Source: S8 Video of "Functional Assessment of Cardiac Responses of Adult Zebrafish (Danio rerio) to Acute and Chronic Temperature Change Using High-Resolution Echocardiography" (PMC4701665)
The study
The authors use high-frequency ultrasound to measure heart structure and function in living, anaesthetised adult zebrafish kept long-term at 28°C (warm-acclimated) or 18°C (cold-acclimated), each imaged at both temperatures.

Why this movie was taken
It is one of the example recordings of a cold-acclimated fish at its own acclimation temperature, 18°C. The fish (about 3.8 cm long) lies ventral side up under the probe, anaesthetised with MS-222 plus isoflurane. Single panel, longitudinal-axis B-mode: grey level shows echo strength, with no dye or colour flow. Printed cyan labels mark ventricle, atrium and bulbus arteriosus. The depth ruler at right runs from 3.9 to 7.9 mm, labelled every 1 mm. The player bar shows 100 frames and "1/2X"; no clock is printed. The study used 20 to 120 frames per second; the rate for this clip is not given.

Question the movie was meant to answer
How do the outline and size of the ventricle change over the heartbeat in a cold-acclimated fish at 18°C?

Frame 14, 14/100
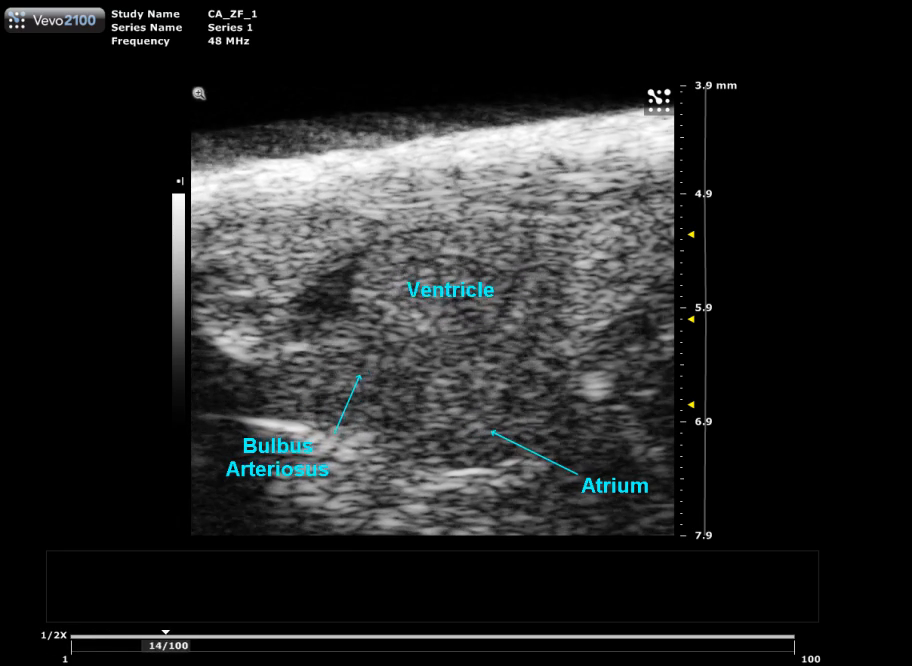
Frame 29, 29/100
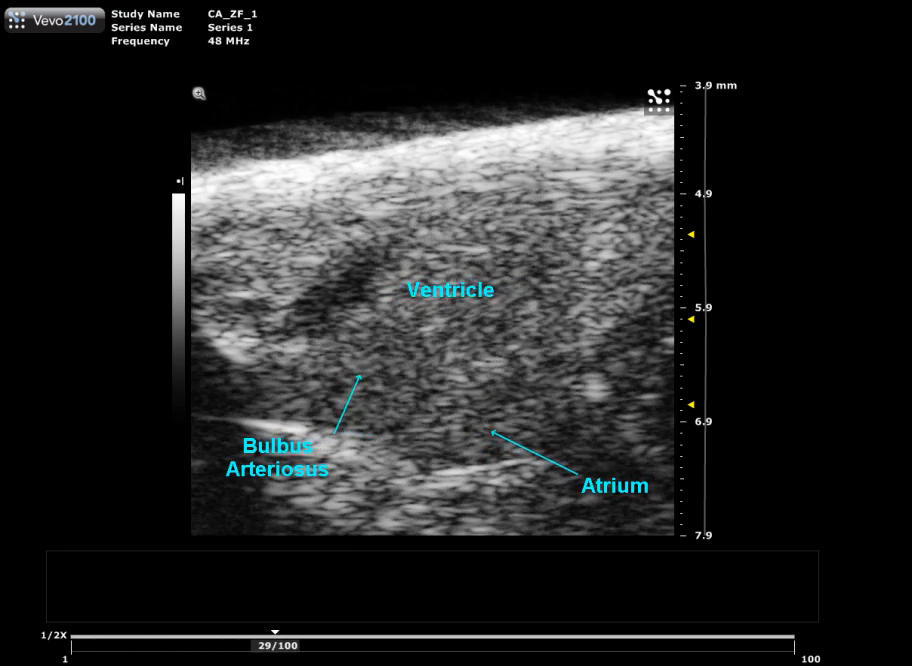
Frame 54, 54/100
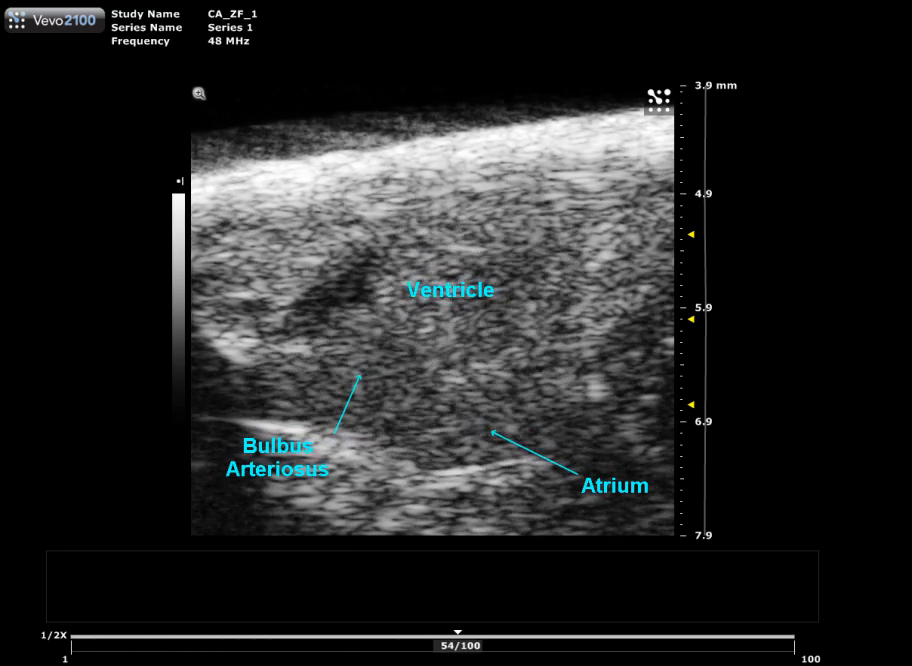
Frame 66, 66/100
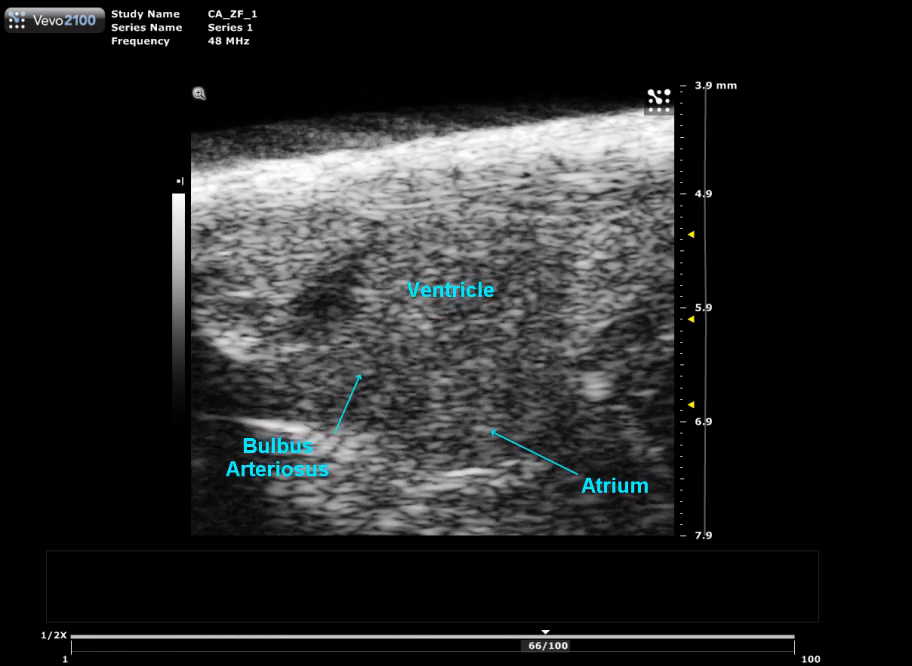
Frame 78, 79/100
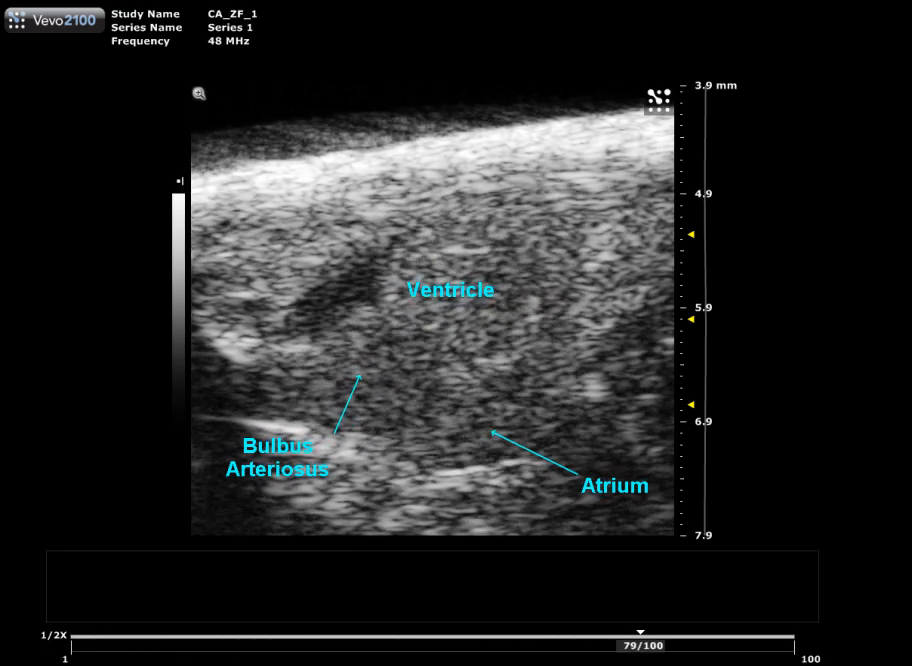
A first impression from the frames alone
The echo travels caudally as well as ventrally, in step with the recoiling headward border. Seen: between frames 26 and 29-31, 51 and 57, and 76 and 79, the echo goes from patches to a compact spot whose centre lies about 0.4-0.5 mm farther caudal and about 0.25 mm farther ventral (by-eye estimates from the contact sheets). The notes reported only the ventral part. The headward border retreats caudally by a similar distance, while caudal reflectors move much less. Inference: the base may descend toward a relatively fixed caudal end, like atrioventricular-plane motion, or the whole heart may recoil caudally. This weakens simple convergence as evidence against translation. If the base does descend, it could help draw venous blood into the atrium.

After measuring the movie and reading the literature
Heart base shifts tailward as well as bellyward
In three of three heartbeats tracked in one adult zebrafish, echoes near the junction of the two heart chambers moved toward the belly and also toward the tail, by less than first thought, which fits the base-to-tip shortening that zebrafish echocardiographers have already described.

Two tests the idea needs were not achieved: the ventricular apex could not be tracked, so whole-heart sliding cannot be fully removed, and inflow to the atrium during ejection cannot be seen in these clips.

What is seen: in three of three tracked contractions of this one cold-acclimated fish, echoes between ventricle and atrium travel toward the tail as well as the belly, and the headward shoulder travels tailward with them. The first reader was right about direction but too large on distance.

The reason is that the echo starts as two patches side by side. From the middle of the pair to the later compact spot looks like 0.39 mm caudally. Followed singly, the right patch moves 0.21-0.27 mm forward in time and 0.14-0.22 mm when traced backward from the spot; the left patch moves 0.24-0.32 mm. Ventral motion is about 0.2-0.3 mm. The backward trace lands on the right patch in two beats of three. Both echo tracks in the third beat fail the forward-backward check. Surrounding tissue also shifts about 0.06 mm tailward, leaving roughly 0.1-0.3 mm. The shoulder moves 0.28-0.39 mm in ten of twelve tracks, while caudal reflectors, which may lie outside the heart, stay within 2 pixels.

This is not the heart sliding as a block. Tracked points draw together in both directions in three of three beats, about 20% along an oblique headward-dorsal to tailward-ventral line and about 10% across it. That estimate rests on about a fifth of the grid points and has residuals of 6-11 pixels. Some translation is present as well.

The likely explanation, inferred, is ordinary longitudinal shortening. The authors' long axis runs obliquely from a dorsal, headward base to a ventral, tailward apex, and they describe their fractional shortening as longitudinal. A base approaching a restrained apex along that line must move both ventrally and caudally.

The caudal part does not clearly repeat. In three of three other B-mode movies the base moves ventrally in one phase of the beat, but its caudal shift is small in two, no larger than the background shift seen here, and unclear in the third. Cardiac phase there is inferred.

In essence this is in print. Wang et al. report that the zebrafish AV annulus moves ventrally in systole and that contraction runs base to apex; Hein et al. measured longitudinal displacement by speckle tracking. What is left is a two-component estimate in one fish. That the descent draws in venous blood is untested.

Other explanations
1. Whole-heart recoil toward the tail as the sole cause: about 10%. For: non-zero centre displacement, 5-9 px caudal shift of surrounding tissue, 8-11 px caudal drift near (540,230). Against: negative strain in 3 of 3 beats. A translation component plus shortening remains possible. 2. Different reflectors lighting up in turn (closing leaflets, out-of-plane motion, echogenic blood) as the main cause: about 15%. For: two patches become one bright spot, correlation drops to 0.5, the spot fades within about 5 frames, the beat-1 backward track misses. Against: continuous strands in the kymograph and backward matches in 2 of 3 beats and the average. It explains part of the first reader's overestimate. 3. Probe motion or drift: accounts only for about 0.06 mm.

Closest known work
Nearest, opened: PMC5278526 (Wang et al. 2017, passages read): adult zebrafish AV annulus moves ventrally in systole and dorsally in diastole; in the long-axis view contraction runs from base to apex, mainly parallel to the axis; tissue Doppler s' measured. Same: ventral motion and mechanism. Left over: a caudal component for individual echoes in one cold-acclimated fish. PMC4390243 (Hein et al. 2015, passages read): long-axis speckle tracking with longitudinal displacement and strain in adult zebrafish; no AV-junction vector in the passages read. PMC5330030 (abstract only): AV-plane displacement in human hearts. PMC4701665 (source, opened): longitudinal FS and Fig 2.

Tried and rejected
Brightest-blob tracking hops among speckles between contractions. Flow summed at fixed points is unreliable where correlation is under 0.5, so landmark tracks with forward-backward checks were used. One run over three movies returned no output and was redone. Apex tracks failed, as did tracks near the caudal ventricular edge at (560,340) (errors 7-10 px). Forward right-patch tracks overshoot the spot by up to 10 px and backward ones give less caudal motion. In S18 no red flow was seen in the deep part of the box during ejection, but that box covers little of the atrium and no vein, so this is not a negative result. Strain was not computed for S9, S1 or S4, so their contraction phase is unproved.

